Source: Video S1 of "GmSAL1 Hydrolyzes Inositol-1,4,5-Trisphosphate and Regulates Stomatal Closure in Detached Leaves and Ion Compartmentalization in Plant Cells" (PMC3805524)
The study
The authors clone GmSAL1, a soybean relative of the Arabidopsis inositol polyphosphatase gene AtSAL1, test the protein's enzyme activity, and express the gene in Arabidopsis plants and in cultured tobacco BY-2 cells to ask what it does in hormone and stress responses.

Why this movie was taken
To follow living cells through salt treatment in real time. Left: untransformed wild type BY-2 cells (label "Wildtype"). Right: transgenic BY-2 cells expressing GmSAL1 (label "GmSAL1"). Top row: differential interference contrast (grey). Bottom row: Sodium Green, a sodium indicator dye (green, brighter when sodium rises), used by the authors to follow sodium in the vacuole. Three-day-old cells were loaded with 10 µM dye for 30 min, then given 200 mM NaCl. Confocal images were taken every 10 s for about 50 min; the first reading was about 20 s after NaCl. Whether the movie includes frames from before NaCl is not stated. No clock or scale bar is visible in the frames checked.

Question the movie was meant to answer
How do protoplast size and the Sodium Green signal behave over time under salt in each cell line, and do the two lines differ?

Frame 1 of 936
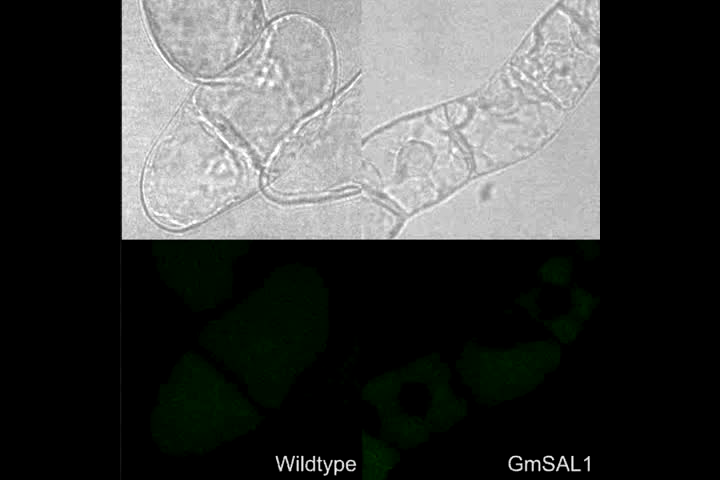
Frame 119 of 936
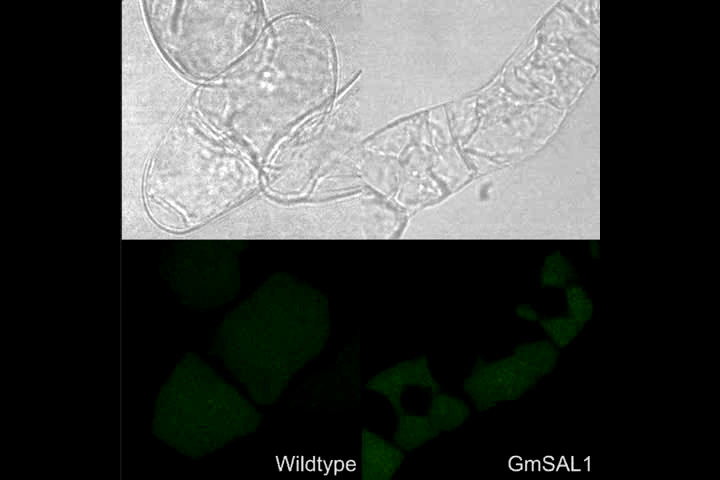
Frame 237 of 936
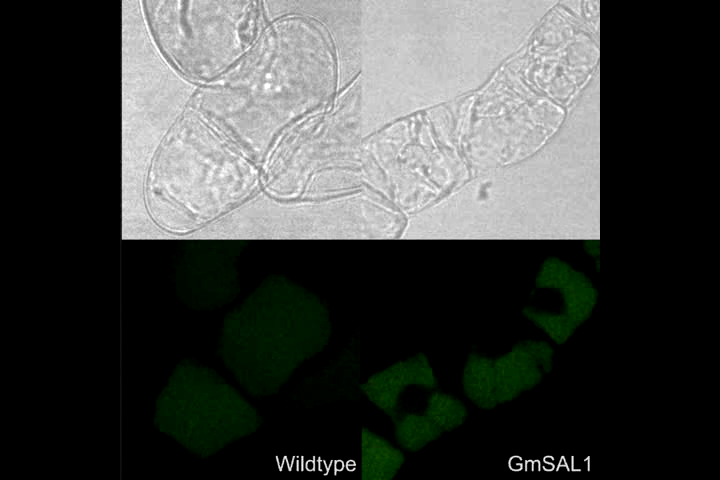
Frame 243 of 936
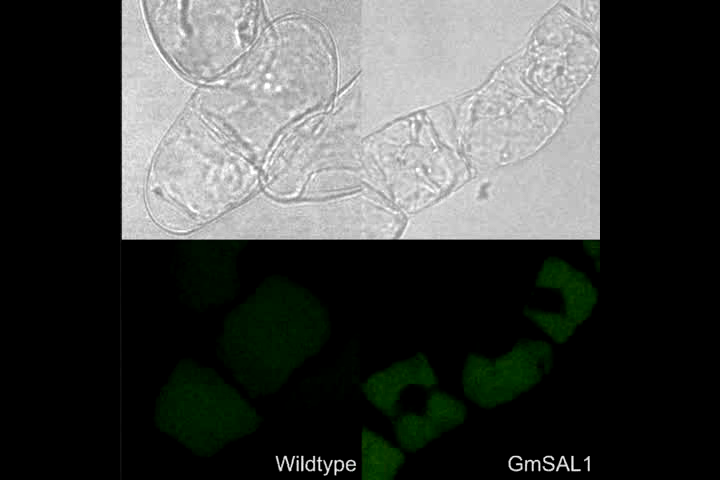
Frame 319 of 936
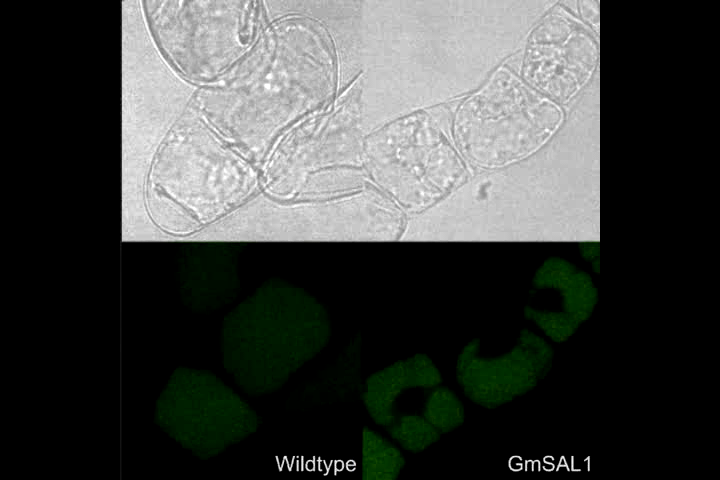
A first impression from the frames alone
GmSAL1 cells lose water faster at first, yet are the ones that recover. Seen: by frame 119 the middle and lower GmSAL1 vacuole sections shrink by about a quarter, while the lower wild-type section barely shrinks. The GmSAL1 cells then turn round at about frame 160 and refill, while wild type shrinks slowly until about frame 691. A line that simply resisted salt should shrink less from the start. Fast loss followed by fast regain suggests GmSAL1 exchanges both water and solute faster, for example through higher membrane water permeability, more sodium-permeable channels, or simply a larger surface-to-volume ratio. The GmSAL1 cells shown are narrower than the large wild-type cells, so geometry is a real rival explanation. The link to the enzyme is a guess.

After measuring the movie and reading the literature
Salted GmSAL1 tobacco cells shrink, then refill
In salt, two of three GmSAL1 tobacco cells shrank for six to seven minutes and then refilled while two measurable wild-type cells kept shrinking, as the authors reported; the two did shrink faster for the first three minutes, but too few cells and no osmotic control make this a difference between the lines.

A plant cell in strong salt loses water and its living body, the protoplast, pulls off the wall. If salt ions enter the vacuole, water can return. The first reader proposed that GmSAL1 cells both lose and regain water faster.

The tests that would settle this (size-matched cells, a pre-salt baseline, iso-osmolar mannitol, control lines filmed the same way) cannot be run on this file, so the cause remains untested.

Seen: 2 of 3 GmSAL1 vacuole sections dip to 83-84% by frame 119, turn at frames 107-131 and end at 116-138%; 2 of 2 measurable wild-type cells end near 70%. The third GmSAL1 cell shows no dip. A third wild-type cell, dim and cut by the frame edge, appeared to dip and recover; I did not count it. Simulated shrinkage with doubled brightness was recovered within a point.

The early lead is partly there. Over frames 11-61, the two dipping GmSAL1 cells lose 3.3 and 5.0% per minute, against 1.7 and 0.5 in wild type, and this order holds at three thresholds. That counts against calling it noise. But the lead is brief: over frames 31-119 the middle wild-type cell, which the first reader left out, loses 2.1% per minute against 2.1 and 1.3. By frame 119 it stands at 87%. The lower wild-type cell used for comparison is misleading, since in DIC its membrane has left the tip while its vacuole section is unchanged. Hand-drawn protoplast outlines overlap and cannot rank the lines.

Geometry explains part: GmSAL1 perimeter-to-area ratios are 1.1-1.3 times higher, which leaves a 1.5-2.4-fold early excess over the middle wild-type cell.

The paper states the initial shrinkage and recovery. Fig. 8, with 4-5 cells per line, shows overlapping, crossing early curves and a significant size difference only from 25 min 20 s; one point near 220 s has GmSAL1 lower. Figs 6 and 7 support survival and sodium signal in three lines but have no size time course. Supplementary figure images could not be opened.

My account is ordinary: variable plasmolysis in both lines, then refilling in GmSAL1 as its vacuolar signal rises threefold. Wild type brightens too, about twofold, part of which may be concentration by shrinkage. That sodium drives refilling is inference, shared with the authors. Faster sodium entry should oppose, not speed, the first loss. Higher water permeability remains possible, at about one in ten. What is solid is published; what is left is a three-minute lead in two cells.

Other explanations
1. Higher membrane water permeability in GmSAL1 (about 10%). For: early rates in 2 of 3 cells and the 220 s point of Fig. 8. Against: lead gone by frame 31-119, third cell has no dip, Fig. 8 curves cross, no non-ionic time course.
2. Geometry (a partial cause, about 40%). Protoplast perimeter/area at frame 1 is 0.047 and 0.049 in GmSAL1, 0.043 and 0.037 per px in wild type. Dividing the frames 11-61 rates by these leaves GmSAL1 still about 1.5-2.4 times middle wild type (arithmetic on), so geometry alone is not enough; and the slower wild-type cell has the higher ratio of its pair.
3. Section and shape effects (a partial cause, about 60%). Vacuole lobes move in and out of plane; GmSAL1 sections end at 116-179% of frame 1; lower wild type plasmolyses in DIC without vacuole-section loss.
4. Different salt arrival or a different start after salt: cannot tell; no pre-salt frames.
5. More sodium-permeable uptake: could explain refilling, but should oppose rather than speed the first loss (inference).
6. Brightness or threshold artefact: not supported.

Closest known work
Nearest: PMC3805524 (source, opened): same experiment, same dip and recovery. Left over: a 3-minute early rate lead in 2 of 3 cells, not established as a line difference.
PMC7037738 (opened at search terms): soybean phosphatase Gs5PTase8 improves BY-2 salt survival; no protoplast-size time course in the passages returned.
PMC13114152 (opened at search terms): tobacco suspension cells, reversible plasmolysis at lower NaCl and severe at 150 mM; no transgene.
PMC3033419 (opened at search terms): fry1/SAL1 mutant phenotypes assigned to the nucleotidase activity, not IP3; mechanism only.
PMC4264158 (not opened, abstract opening): tonoplast aquaporin CaTIP1-1 and osmotic stress in tobacco; a lead only.

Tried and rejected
Convex-hull area jumps when vacuole lobes join. Debris phase correlation: about 2 px to frame 237, unreliable later as the debris defocuses. Artefact from brightening: rejected by simulation. My own first statement that the early lead was one slow wild-type cell only: narrowed, because with frames 11-61 both dipping GmSAL1 cells lead both wild-type cells. Hand DIC outlines as a ranking: too imprecise. Literature searches surfaced no paper on SAL1 and faster water exchange.

